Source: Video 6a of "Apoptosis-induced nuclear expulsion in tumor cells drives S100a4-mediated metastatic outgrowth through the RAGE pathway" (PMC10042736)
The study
The authors treat cultured tumour cells with cell death-inducing drugs, film their chromatin by time-lapse microscopy, and test what the histone-citrullinating enzyme Padi4 and the caspases do in the dying cells.

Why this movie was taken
It is one of four matched movies (6a to 6d) of EO771-LMB cells, a highly metastatic derivative of the mouse mammary tumour line EO771, with or without Padi4 (knockout) and with or without caspase-3 (knockdown). By the caption's order, this one is Padi4 wild type and caspase-3 wild type, the reference for the other three. Cells are serum-starved and treated with navitoclax, a BCL-2 inhibitor that induces apoptosis. Green is H2B-GFP, a tagged histone that marks chromatin; the rest of the cell is not labelled. Single panel, one field. The printed clock (hr:min) runs from 00:00 to 11:48 over 60 frames, about 12 min apart. No scale bar is visible; whether it is widefield or confocal is not stated for this movie.

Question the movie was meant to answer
What happens to the chromatin of cells with both Padi4 and caspase-3 during navitoclax treatment, and when?

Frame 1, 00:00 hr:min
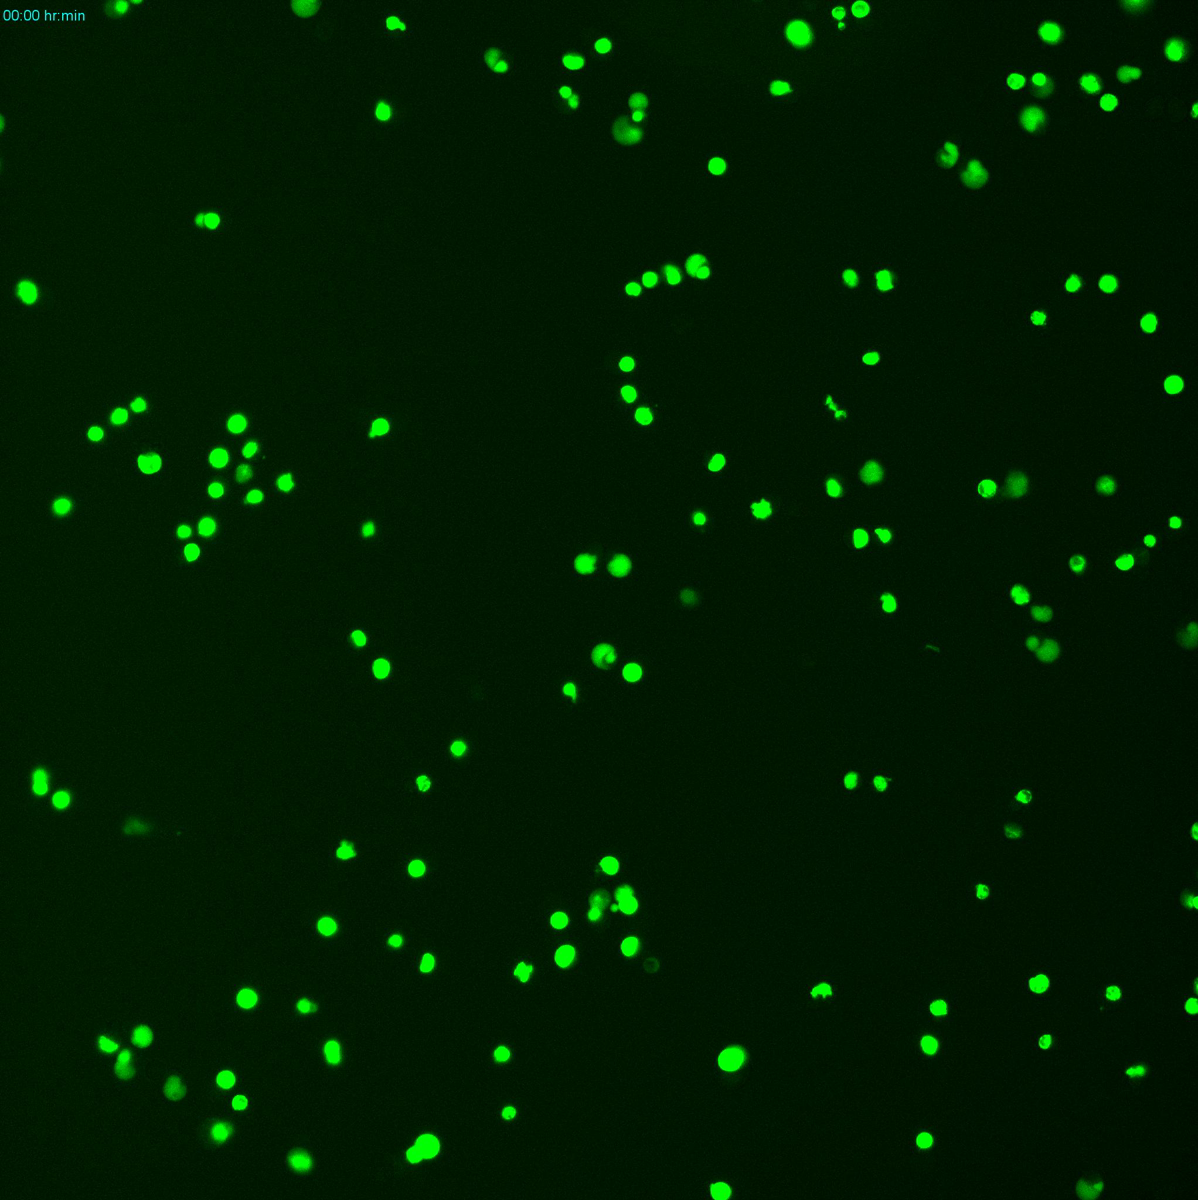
These are mouse mammary tumour cells in which only chromatin is visible, through H2B-GFP built into the nucleosomes. Healthy cells keep BAX and BAK in check with BCL-2-family proteins. Navitoclax blocks these guardians, so mitochondria can release cytochrome c, which activates caspase-9 and then caspase-3. In other cells, caspase-3 frees the nuclease CAD and cuts nuclear structural proteins, so chromatin condenses and the nucleus breaks up. Padi4 converts histone arginines to citrulline, removing positive charge and weakening the histones' grip on DNA; in neutrophils this helps expel chromatin as extracellular traps. With both enzymes present, the movie tests whether chromatin stays packed after condensing or later loosens, and when.

The population is already mixed at clock zero. Many nuclei are compact, smooth and intensely bright, and others are lobed, notched or split into adjoining pieces, as expected of apoptotic condensation and fragmentation. A minority are larger and dimmer, some with a dense cap or ball of chromatin inside a fainter body, which could be partly decondensed chromatin or cells lying out of focus. Death has therefore probably begun before filming, though rounding, mitosis or serum starvation could account for some compact nuclei, and saturated signal hides their internal texture.

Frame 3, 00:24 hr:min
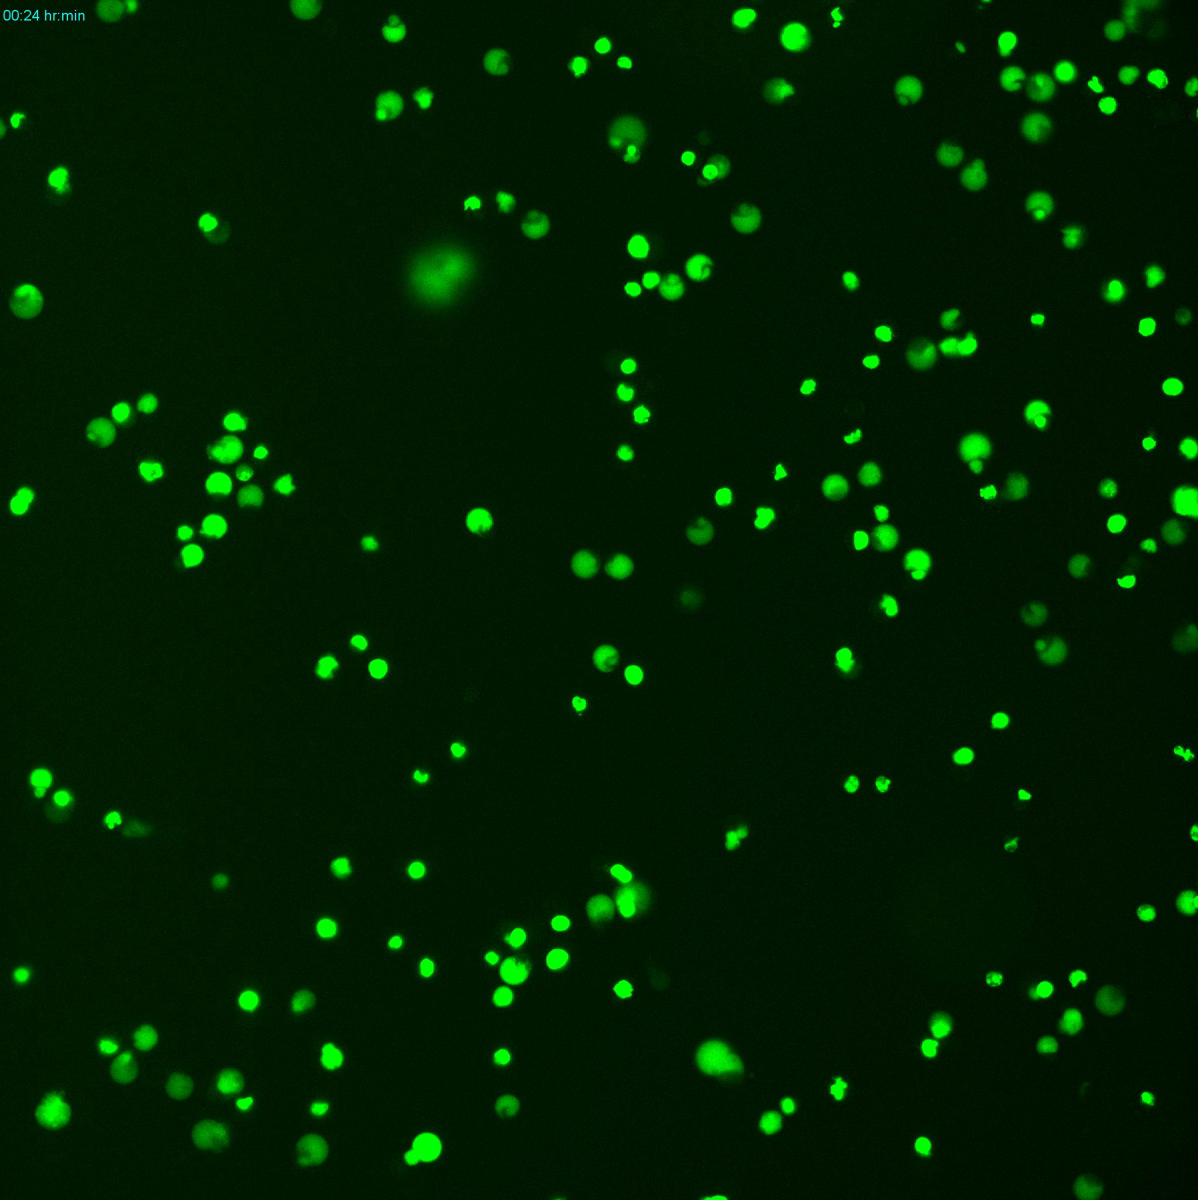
Condensed chromatin is already reopening in some dying cells, abruptly and cell by cell. In the left-hand cluster, at the left edge and among the cells on the right, several small, intensely bright nuclei become rounder, up to about twice as wide and dimmer at nearly the same spot. Most do so within a single 12-min interval and then stay enlarged. H2B-GFP is probably spreading through a larger volume, though some histone loss is possible. Many of these bodies have a crisp notch or a denser patch, so blur alone cannot explain them. This favours decondensation over the out-of-focus reading offered earlier for the larger, dimmer nuclei.

Such speed suggests a threshold, perhaps calcium entering through a failing membrane and activating Padi4, with caspase-3 having weakened the nuclear scaffold. Osmotic swelling could contribute, and this movie alone cannot separate them. Neighbouring nuclei stay compact or lobed, so timing is unsynchronised. Other nuclei newly enter view, probably loosely attached cells drifting or settling, so raw counts do not measure conversion.

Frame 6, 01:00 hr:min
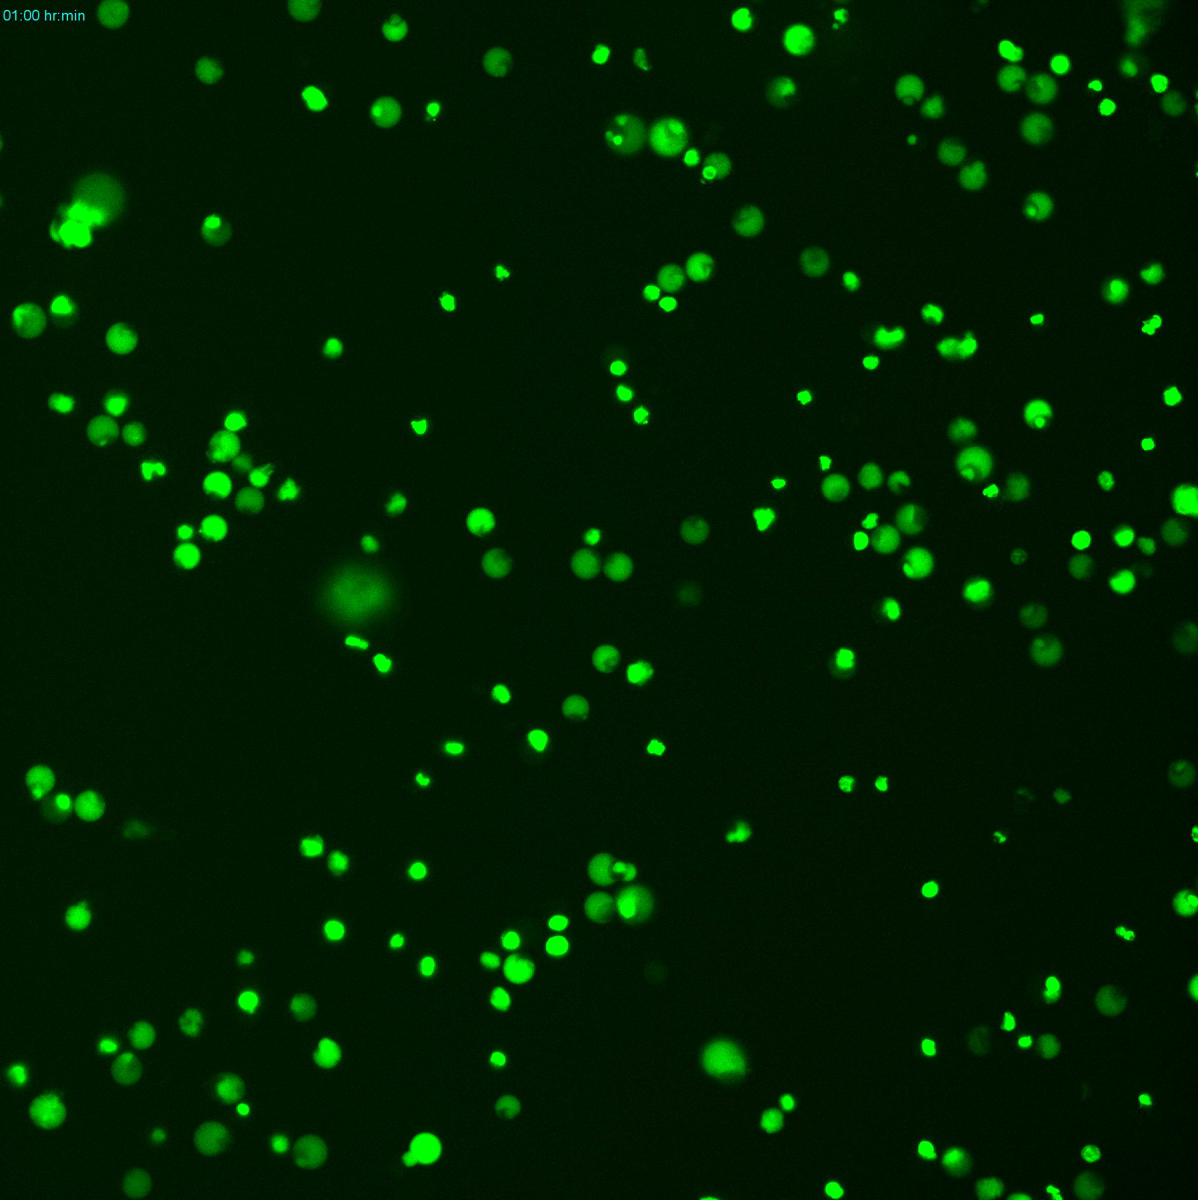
Chromatin continues to open cell by cell, without spreading as a wave. In the left cluster, a dense crescent keeps its shape until 00:36 and is a dim, nearly even disc by 00:48. Near the field centre, a small lobed nucleus has become a wider, dimmer sphere by 00:48. Other bodies lose their dense side lobes and round into one outline, so separate chromatin masses may be merging inside one cell, though an overlapping piece could have moved away.

The opened state holds but is not static. A pair of adjacent spheres near the centre widens by a further 7% or so and dims by about a fifth over the 36 min, while the total signal of each falls by only about 7%. H2B-GFP is therefore mostly spreading through a larger volume rather than leaving. The smooth edges suggest that something still confines the loosened chromatin, possibly the unlabelled plasma membrane after the nuclear envelope has failed. The capped sphere above the left cluster also persists, so opening can apparently stall partway. A lobed nucleus beside that cluster separates further into two without expanding; fragmentation alone therefore does not immediately trigger opening. Drifting clumps and newcomers still make counts unreliable.

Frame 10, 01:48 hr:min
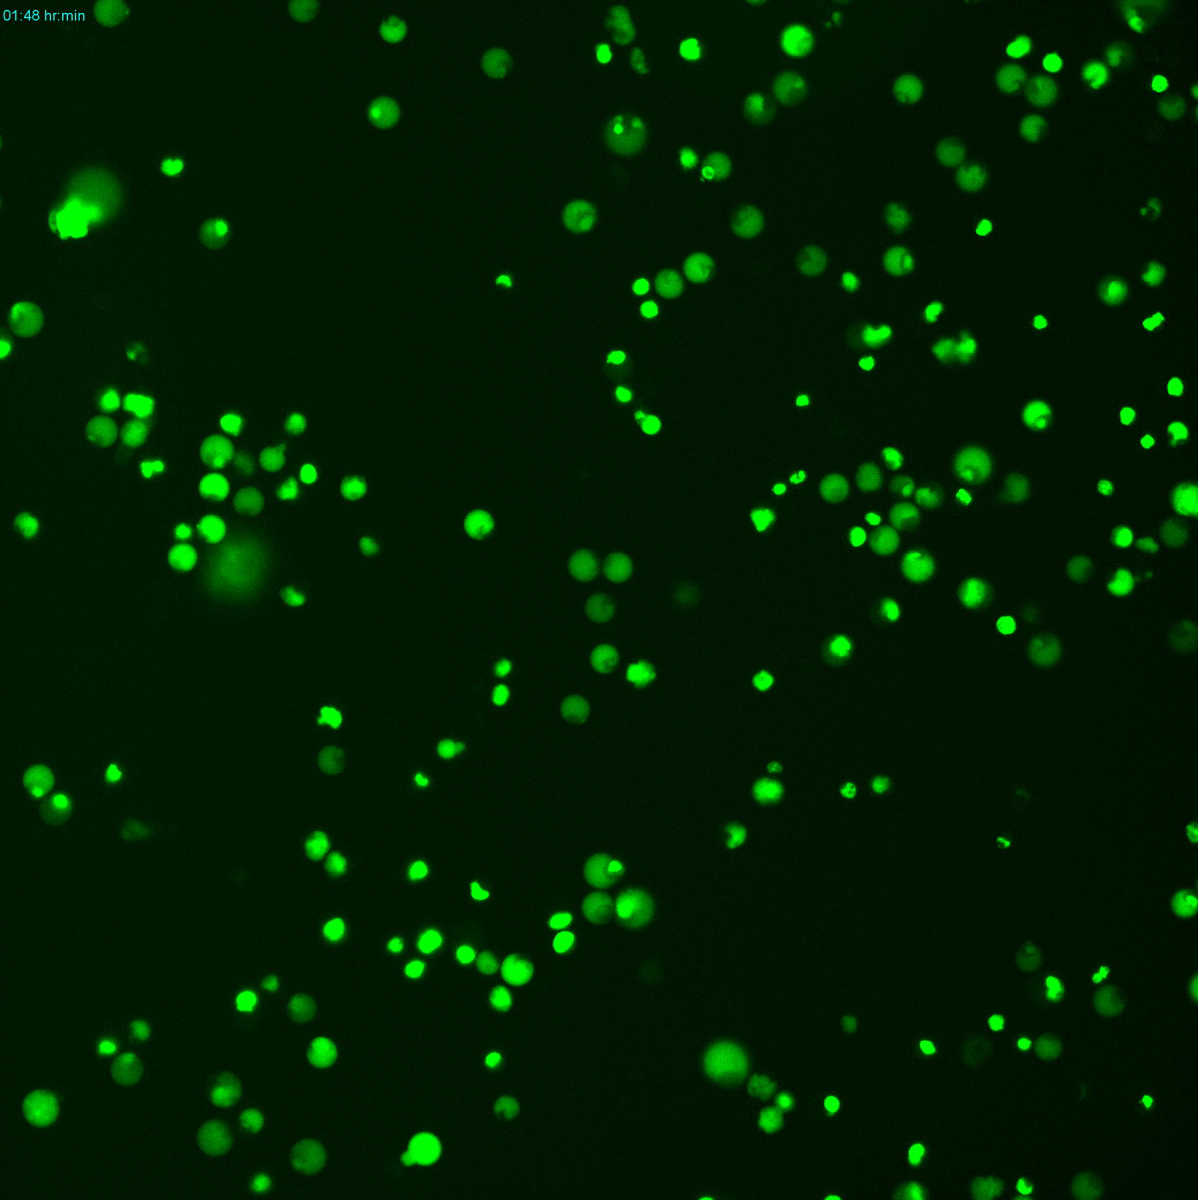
Chromatin keeps opening in individual cells, but some openings are now slower and incomplete. In the left cluster, a dense nucleus with a narrow projection rounds, widens and dims between 01:00 and 01:24, then holds that shape with the projection still attached. Near the lower centre-left, a compact lobed nucleus also becomes broader and dimmer yet keeps its lobes. Loosening can thus be uneven within one nucleus, perhaps because some chromatin remains cross-linked, tethered or less citrullinated.

The fragmented nucleus beside the left cluster stays dense, and the opened pair near the centre stays spherical, so neither condensation nor opening sets a fixed clock for the next step. Most loosened chromatin remains confined. The exception to watch is at 01:48, when a faint, elongated streak of H2B-GFP projects from beneath an opened cell at the upper left of the left cluster. It adds signal on top of that cell's own, so it could be a free chromatin filament drifting across it or material starting to leave it; this frame cannot decide.

In the capped sphere above the left cluster, the dense cap shifts to the opposite side, probably because the loosely attached cell rolls. Rolling could hide or expose notches, so apparent merging of lobes needs caution.

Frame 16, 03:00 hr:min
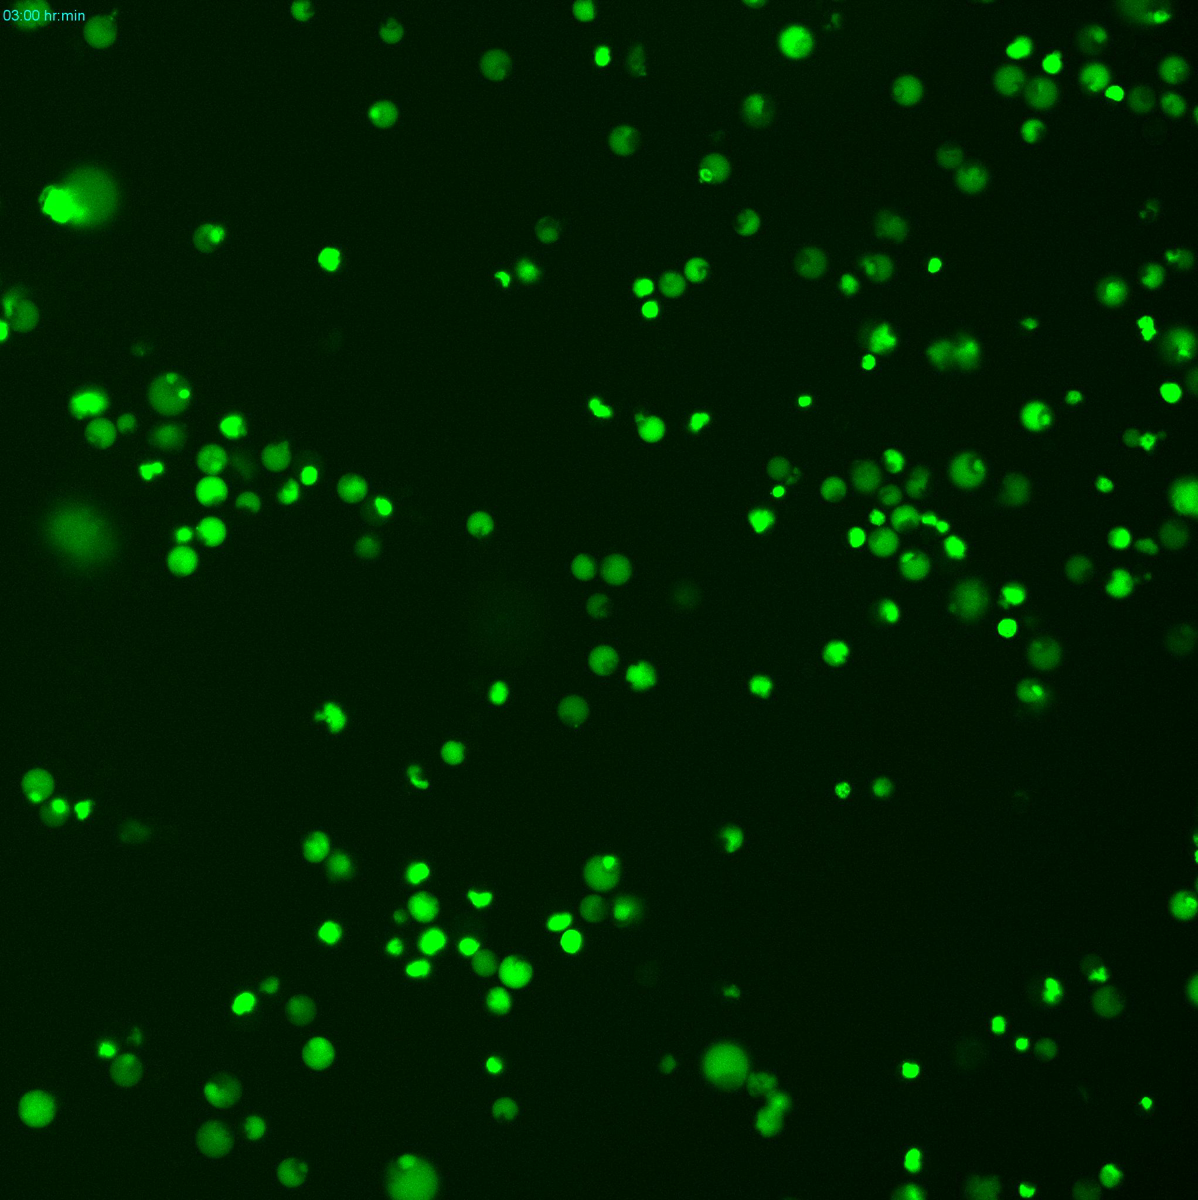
Some opened cells now take a second step, an abrupt loss of chromatin signal. In the left cluster, the large upper sphere loses about a quarter of its H2B-GFP between 02:24 and 02:36, and the dim disc below it loses almost 30% by 02:24. An isolated notched sphere to the right of the cluster loses about 40% between 02:36 and 02:48, and the left member of the centre pair about 30% by 03:00. Such steps after a long constant signal fit rupture of a swollen cell, releasing histones or small chromatin fragments; proteolysis could contribute. After the drop these bodies shrink and brighten at nearly constant total signal, so the retained chromatin appears to draw together.

Other cells spread instead. Among the right-hand cells, a bright capped sphere turns wide, ragged and hazy between 02:00 and 02:12, yet keeps about 80% of its signal at 03:00. A small lobed nucleus right of the left cluster softens and widens at 02:48 with little loss. Neighbours stay sharp, which favours chromatin expanding past its former boundary over a focus change.

At 02:00 a bright, curved filament about two cell diameters long lies free beside the left cluster, then drifts away by 02:24. The cell it crossed at 01:48 loses over 40% of its signal by 02:12, but the filament carries more than that, so it cannot come from that cell alone. It is probably expelled chromatin from an unseen source.

First openings continue at lower centre-left, while the three-lobed nucleus beside the left cluster stays compact.

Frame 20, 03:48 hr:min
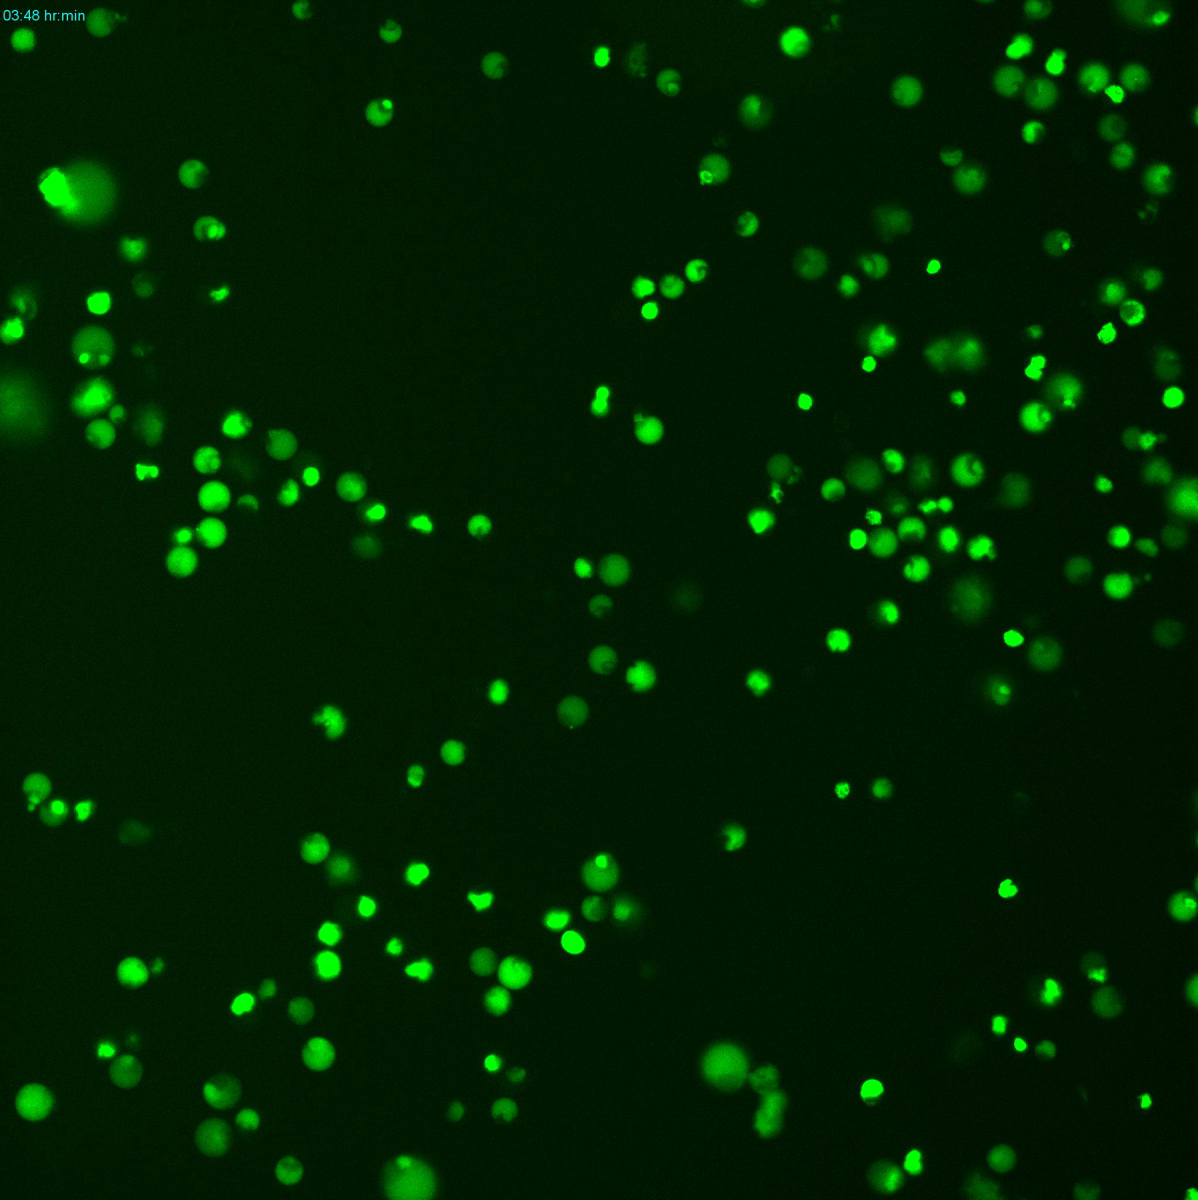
Cells that lost part of their H2B-GFP are now compacting what remains. The left member of the centre pair, already reduced by 03:00, narrows by a further sixth and brightens by about 40% by 03:48, while its total signal stays constant. The large upper sphere of the left cluster and the isolated cell to its right do the same. Constant total signal means little histone leaves during this phase, and the repeated pattern makes rolling an unlikely cause. The ruptured cell probably contracts around its retained chromatin; in starved HeLa cells dying with active caspases, the swollen membrane likewise contracts slowly after an abrupt swelling (PMC4649531). In the left cluster, a notched cap also shrinks at nearly constant signal until 03:36, then loses about a third by 03:48, so compaction need not be the end.

Other chromatin keeps spreading. Among the right-hand cells, a capped sphere that had become hazy grows wider and fainter, and a smooth sphere nearby becomes a broad, weak disc.

First changes continue too: toward the lower left of the field, a lobed nucleus broadens but keeps its side lobe, and among the right-hand cells a small, dense nucleus becomes irregular and fragmented. The three-lobed nucleus remains compact and most spheres hold, so no step is inevitable at this stage. The hazy body drifts toward the left edge while keeping its rounded outline, favouring a floating, out-of-focus cell or clump over freshly expelled chromatin.

